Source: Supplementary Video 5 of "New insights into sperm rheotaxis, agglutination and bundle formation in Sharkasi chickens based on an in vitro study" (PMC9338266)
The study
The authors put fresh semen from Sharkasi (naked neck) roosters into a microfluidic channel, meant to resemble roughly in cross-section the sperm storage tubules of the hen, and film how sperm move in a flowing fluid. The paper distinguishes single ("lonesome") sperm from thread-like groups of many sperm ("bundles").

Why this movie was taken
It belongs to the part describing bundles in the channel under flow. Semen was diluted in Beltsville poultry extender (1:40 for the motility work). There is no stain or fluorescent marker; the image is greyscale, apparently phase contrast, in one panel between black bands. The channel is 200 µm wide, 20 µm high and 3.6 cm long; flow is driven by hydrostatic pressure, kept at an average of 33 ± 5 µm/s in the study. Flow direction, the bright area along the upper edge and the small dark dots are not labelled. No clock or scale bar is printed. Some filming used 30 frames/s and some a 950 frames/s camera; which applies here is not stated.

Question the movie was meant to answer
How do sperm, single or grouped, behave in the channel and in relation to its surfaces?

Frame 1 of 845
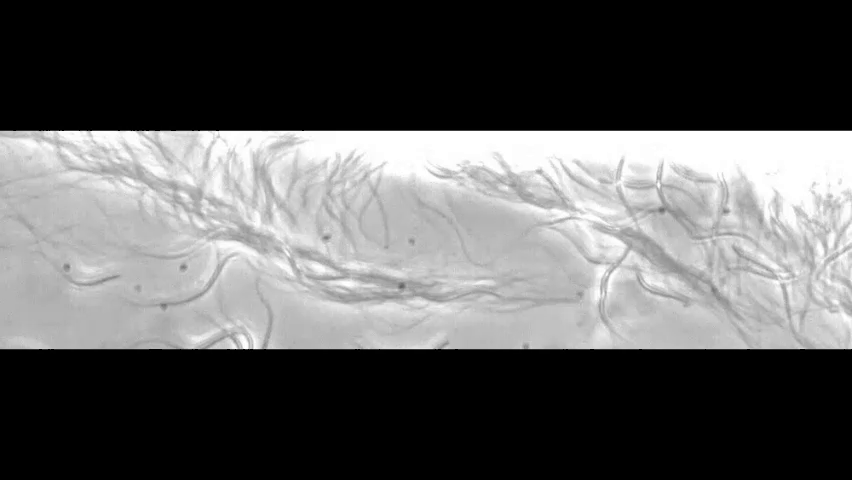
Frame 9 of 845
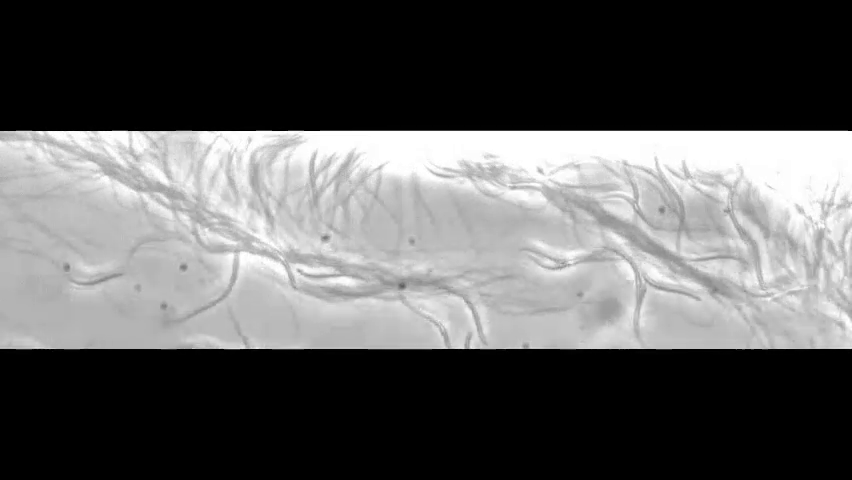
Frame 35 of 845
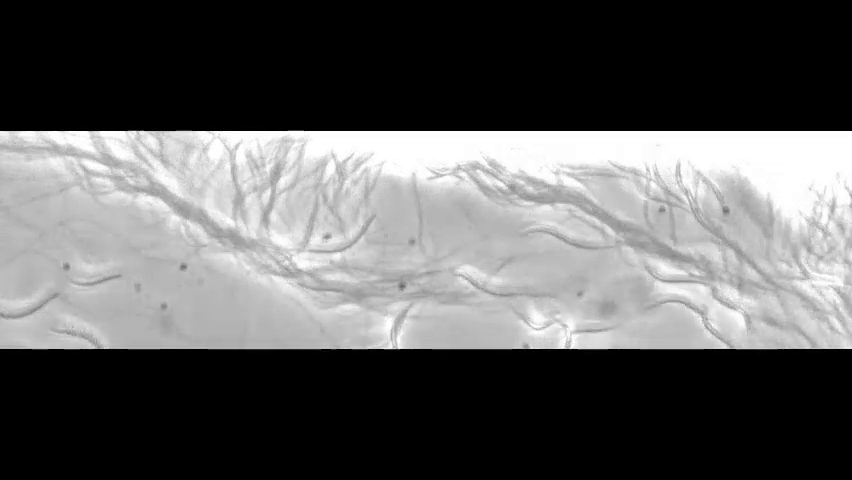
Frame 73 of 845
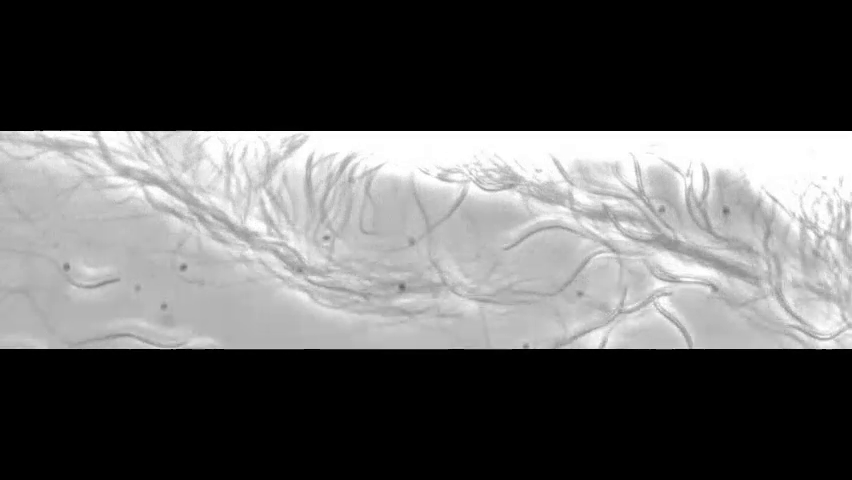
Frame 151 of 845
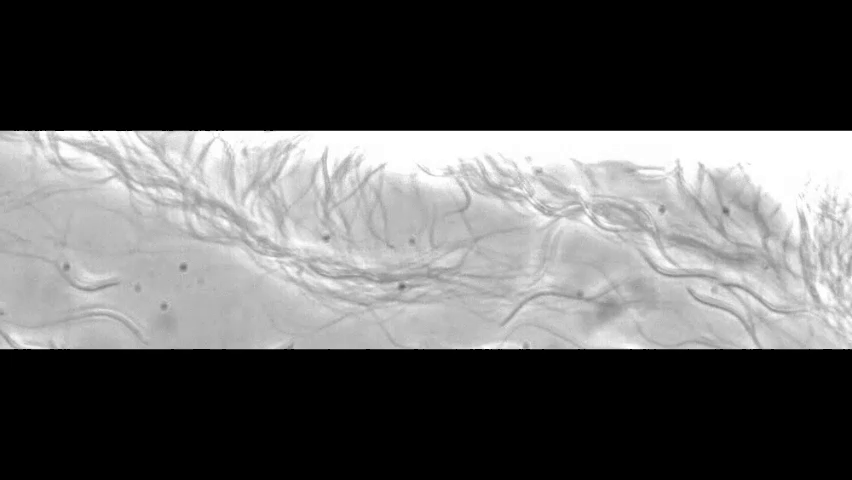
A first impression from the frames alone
Bundles cycle reversibly between smooth, dense bands and open meshes without dispersing. Seen: the right cord is compact at 35, open at 151, dense in its far half at 257, loose at 295 and dense again at 453 and 724. The left cord's tail parts at 781 and regathers by 845. Neither cord is displaced. Inference: cohesion is dynamic and local, which fits beats falling in and out of register or weak, slippery adhesion. The background treats bundles as a category and does not predict switching. Whether packing travels along the cord, has a characteristic time, or is related between the two cords is open.

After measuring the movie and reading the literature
Rooster sperm ropes loosen and tighten in patches
In one movie, two of two ropes of rooster sperm stay in place while small patches along them tighten and loosen irregularly, and neither rope was found to cycle as a whole between a tight and an open state.

What is missing comes first. No movie shows immotile sperm or stopped flow, no sperm was followed in or out of a rope, and my test for two states had no known switch to detect. The cause is therefore inferred. Everything measured comes from two ropes in one movie.

The first reader saw ropes of rooster sperm by the channel wall cycling between smooth dense bands and open meshes without dispersing. I straightened both ropes and followed how dark and concentrated the band was along each, in 423 frames.

The persistence is real in two of two ropes: they stay along the same lines throughout. So is the changing packing: at a given point band darkness varies by about a third of its mean, compact and open frames differ by eye, and focus is steady.

A cycle between two states was not found. Values spread around one mean in five of five segments, with no clear recurring interval. Patches are short: correlation falls to about a third at 20 px and a tenth or less at 60 px, and the rope average varies by only about 10%. Darkness and texture do not trade off. Five of the eight cited frames fit when the best segment is chosen afterwards; 845 is weak, and 295 and 725 do not fit.

The simplest reading, at about 60%, is that beating sperm overlap by chance while others pass over or along the rope. Sperm beating on the wall outside the ropes fluctuate about as much. Against it, 35-43% of the variance is slower than about 14 frames, and weak changes travel downstream. Two of five segment pairs just exceed chance, one of them between the ropes. Slippery adhesion, or beats drifting in and out of register, could explain part of this and remain open. Pulsing flow is unlikely because the ropes do not change together.

One of five other movies opened, Video 4, shows one swimming bundle whose rear strands part, close and splay again, by eye. The others do not resolve packing.

The source paper cites this movie only for wall adhesion; it describes oscillating heads, wrapped tails and eventual dispersal, not packing over time. Figures 2 and 3 were viewed. The nearest result I opened is bull sperm clusters that form, split and exchange members, unattached. What is left as new is small: local, irregular packing change in two wall-attached rooster ropes. Tracking marked sperm at a known frame rate, with motility reversibly stopped, would settle the cause.

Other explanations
1. Weak, slippery adhesion with real local detachment and reattachment: about 18%. For: slow component; strands part and rejoin in 1 Video 4 bundle. Against: nothing decisive; contacts and individual sperm are not resolved. Untested.
2. Neighbouring beats fall in and out of register: about 15%. For: patches are short and fast; weak downstream lag. Against: no periodic packing signal. Sampling every second frame may alias beats, so this is not excluded.
3. Flow pulsation or wall motion: about 3%. Against: lag-0 cross-cord correlations only -0.18 to +0.18; static dots fixed; paper says hydrostatic drive does not pulsate.
4. Focus or video coding: about 2%.
5. True two-state switch of the whole bundle: about 2%; no positive control for the test.

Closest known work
Nearest: PMC5466690 (passages opened), bull sperm clusters in viscoelastic fluid associate, dissociate, split and form. Same: dynamic sperm groups. Differs: unattached free swimmers, 2-16 cells.
PMC9535079 (passages opened): bull clusters under flow; sperm often leave clusters of more than four in under 3.6 s. Same difference.
PMC9640612 (passages opened), same group: Sharkasi bundles grow, net, spiral, stick to walls; random detachment discussed; no packing measurement in passages read.
PMC9338266 (source, opened): same bundles, no packing dynamics.
PMC3747275 (search result only): simulated bacterial flagella slip and unbundle; analogy.
Left as new: only a description of local, irregular packing change in 2 wall-attached rooster cords. Six searches found no such measurement in bird sperm.

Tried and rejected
Threshold width of the cord: dominated by static dots and passing or stuck sperm. Texture as the open-mesh measure: not opposed to band darkness, partly affected by coding. Beat clock from stuck sperm: spectra dominated by slow power; fringe peaks near 8.3 and 6.5 frames, the first close to the 7.9-frame coding rhythm, so no beat rate claimed. Co-moving width in Video 4: tracking slipped, discarded. Background strips were not free of sperm, so there is no true negative strip. Seconds and microns not attempted: frame rate and scale not given for this movie.

